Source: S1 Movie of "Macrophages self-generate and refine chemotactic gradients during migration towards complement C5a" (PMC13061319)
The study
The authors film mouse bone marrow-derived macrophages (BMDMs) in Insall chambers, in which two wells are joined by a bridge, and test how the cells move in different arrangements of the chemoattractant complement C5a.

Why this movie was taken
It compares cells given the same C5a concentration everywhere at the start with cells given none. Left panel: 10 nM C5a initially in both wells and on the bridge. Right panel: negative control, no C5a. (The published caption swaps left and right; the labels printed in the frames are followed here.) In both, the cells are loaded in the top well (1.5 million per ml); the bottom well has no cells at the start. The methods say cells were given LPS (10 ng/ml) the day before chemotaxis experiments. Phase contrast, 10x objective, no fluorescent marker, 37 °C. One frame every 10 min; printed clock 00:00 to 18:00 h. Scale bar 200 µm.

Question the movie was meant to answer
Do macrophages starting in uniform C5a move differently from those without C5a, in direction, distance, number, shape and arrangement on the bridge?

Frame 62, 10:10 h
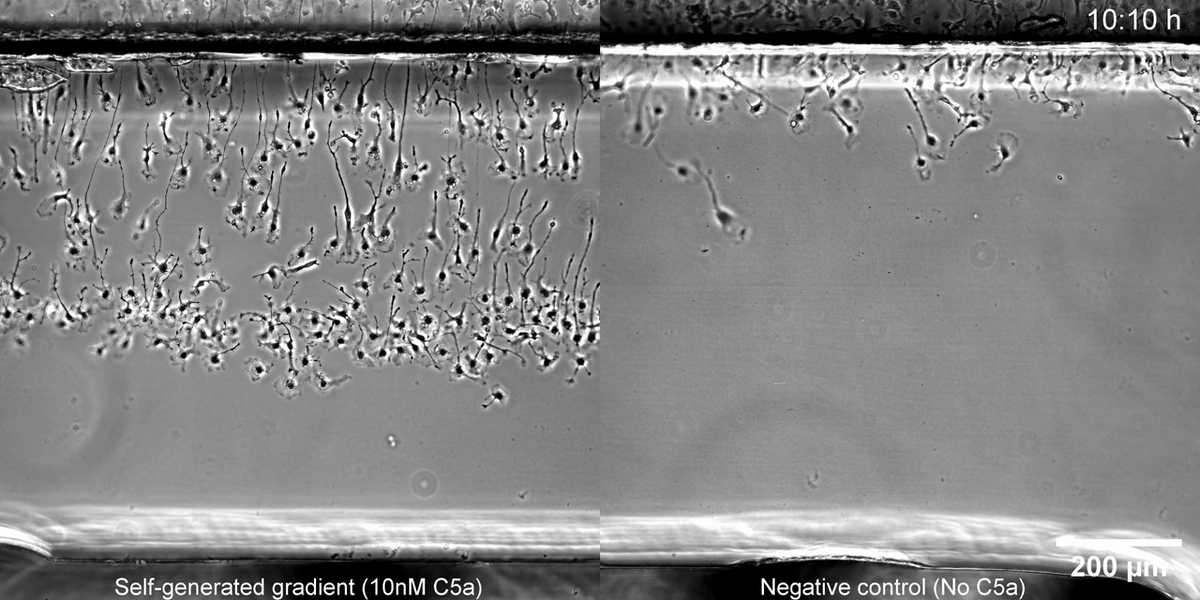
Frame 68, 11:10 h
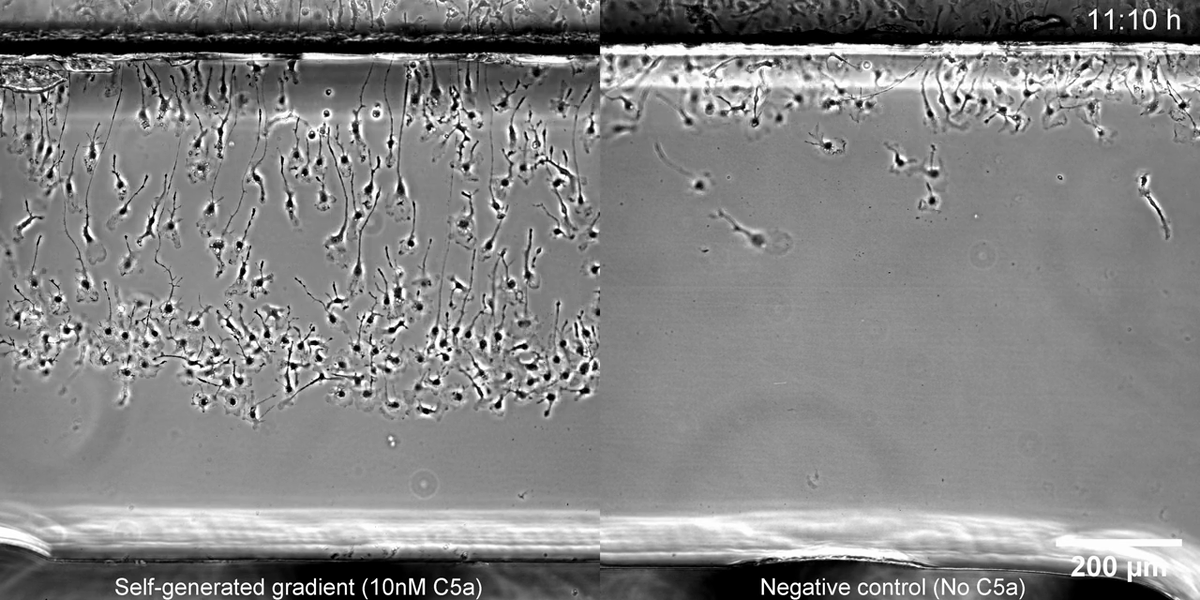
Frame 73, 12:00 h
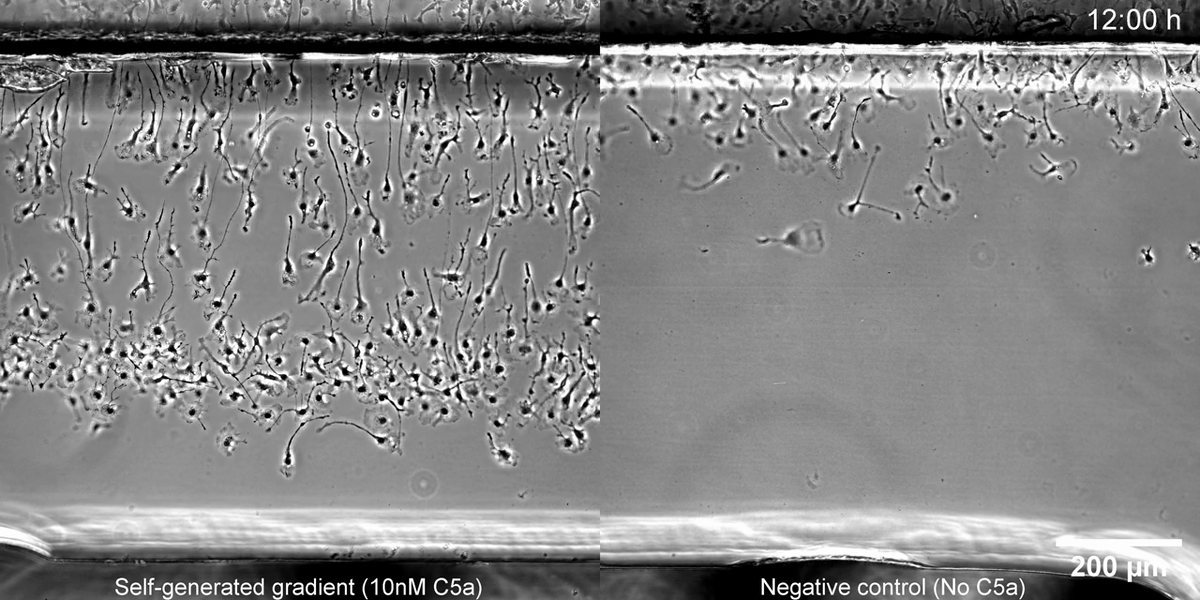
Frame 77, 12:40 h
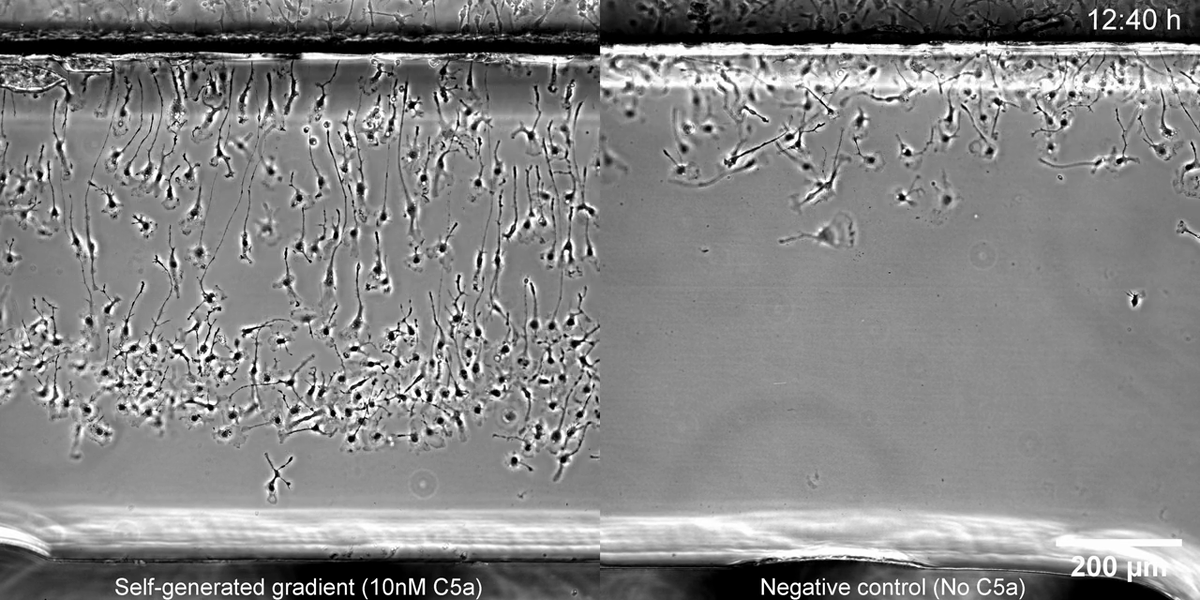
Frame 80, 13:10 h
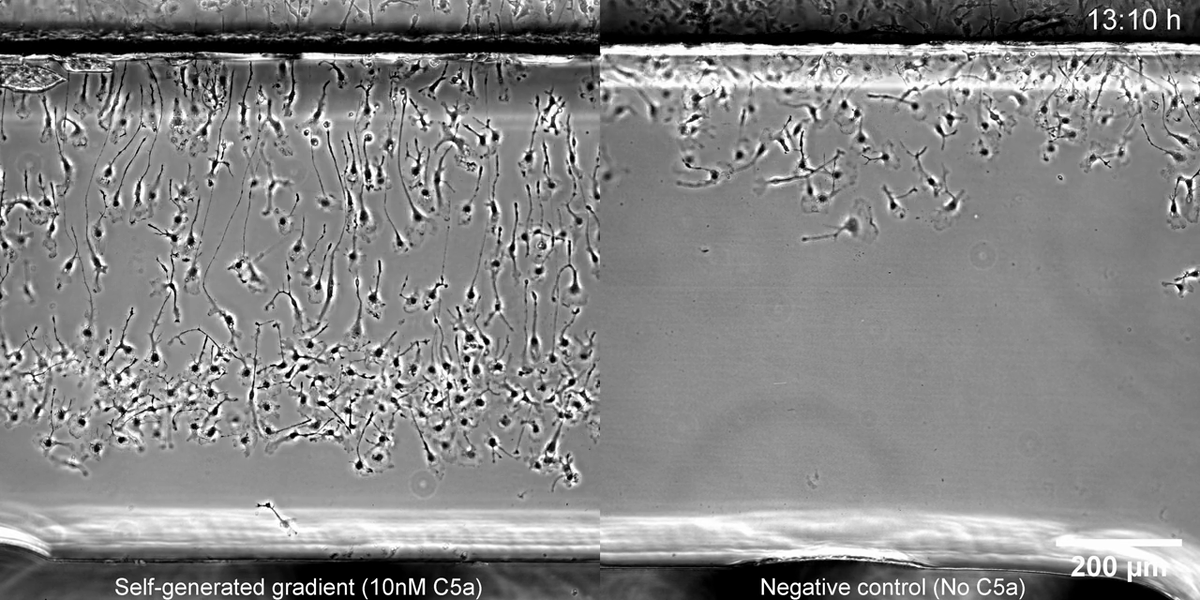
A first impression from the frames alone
The crest decelerates before it reaches the far well and becomes a nearly stationary, filling band. Seen: the front holds about 70 to 75 µm/h until about 10:10 h, then slows gradually and almost halts, while followers still arrive at its rear and single cells pass over the lip. Slowing begins well before contact with the edge, so the lip alone is a poor explanation. Inference: the cell-free far well may resupply C5a until the crest cannot maintain a readable gradient. Crowding or falling net removal per cell are alternatives.

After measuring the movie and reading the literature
Macrophage wave loses its heading before the edge
In one filmed run, a dense wave of macrophages crossing a bridge filled with C5a slowed well before the far edge because its cells increasingly stopped agreeing on direction, while cells arriving behind them still steered almost straight; why is not yet tested.

The cause was not tested: C5a was not imaged in this run and no movie varies bridge length or far-well dose alone. What follows separates what is seen from what is inferred.

Seen. The macrophage wave slows well before the far edge. Its front advances at about 74 µm/h until about 10 h, then at 46, 33 and 24 µm/h. At onset it is roughly 300 µm from the far edge and 225 µm from the lip band. The density peak becomes almost stationary after about 14 h, while the leading edge still creeps at about 24 µm/h. Detected crest cells rise from 102 to 224.

Tracking shows that cells keep crawling but stop agreeing on direction. Band directional index falls from about 0.95 to 0.5-0.65, and that of the leaders to 0.33, below the band in 6 of 7 time bins from frame 55. Followers stay at 0.92-0.96 in 6 of 6 bins from frame 63. Ageing, light damage and focus therefore fail as explanations. Crowding is weak, because crest density changes little until the last frames.

Two other panels have 10 nM in the far well. In both the leaders slow and lose direction, but followers are spared only in S4.

Inferred. Resupply from the full well could saturate receptors at the crest. It fits the loss growing from 3 to 100 nM, and a simulation with the authors' parameters slows on an 800 µm bridge (59 to 43 µm/h) more than on one twice as long (58 to 52). Several results go against it. The simulation slows too little at the distance where real cells already slow, and depends on an assumed depth. At 30 and 100 nM leaders steer better than the band, opposite to this movie. Onset distance varies at one dose, and the sparse S3 cells got closer. I give resupply about 50% as main cause; receptor loss is the leading rival.

The paper plots the slowing in Fig 1D and does not discuss it. Its 10 nM simulation keeps constant speed. The principle is in print: simulated stalling when influx exceeds removal, leaders saturating, reservoirs flattening self-generated gradients. This is a new case of a known kind.

Deciding test: labelled C5a on bridges of two lengths. Resupply predicts direction fails where C5a at the crest exceeds a few nM, whatever the clock; receptor loss predicts failure at low C5a in long-exposed cells.

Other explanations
1. Receptor loss or falling uptake per cell in the crest, longest exposed: about 22%. For: the simulation needs extra weakening; onset distance varies. Against: none direct; individual exposure histories were not followed.
2. Mutual attraction within the crest by a secondary attractant: about 12%. For: would hold a band and turn leaders back; the paper allows secondary attractants. Against: authors' reply reports no LTB4; removing ATP made cells faster, which neither supports nor excludes it. Untested.
3. Crowding: about 8%. Against: density 6.9-7.6 cells per 10^4 µm² while fast, 7.4-8.5 in frames 63-99 while slowing; leaders, with free space ahead, lose direction most. For: density does rise slightly, reaches 10.2 at frame 105, and detection may undercount packed cells.
4. Far lip as a barrier: about 3% for onset; may add in the last hours.
5. Elapsed time, phototoxicity, drift, focus: about 2%. Followers in the same frames unaffected; drift lateral.
Remaining 3%: unlisted.

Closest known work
PMC7066204 (opened, keyword passages), nearest: simulated cells in a self-generated gradient progress, then stall when influx needs more cells to degrade it than are present. Same principle; there a widening circle in simulation, here real cells on a straight bridge toward a full well.
PMC12403085 (opened, passages): theory and dendritic-cell data; an attractant reservoir flattens self-generated gradients and only a closed system gives travelling waves. There the reservoir touches the whole field; here it is at one end.
PMC4794234 (opened, passages): front cells saturate and drop back while rear cells catch up, giving the dense peak. Similar signature, not tied to nearing a reservoir.
PMC3001854 (opened): the chamber; passages gave no gap depth.
PMC4196730, PMC5665449: search listings only.
Left as new: tracked cells showing that a crest slows by losing direction while followers keep it (S1, S4), and that the paper's 10 nM simulation lacks the slowing.

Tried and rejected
Fixed stopping distance: onset differs at 10 nM. Crowding as main cause: density changes little while direction falls. Time alone: followers unaffected. Count x front distance constant: fails. "Leaders always fail first": holds in S1, late in S4, reversed at 30 and 100 nM. First S4 tracking locked onto the static lip, redone. First script failed on import. Simulation with a closed far end stops early as attractant runs out: there the far well sustains the wave as well as slowing it. At 200 µm depth the simulation moved much too slowly.

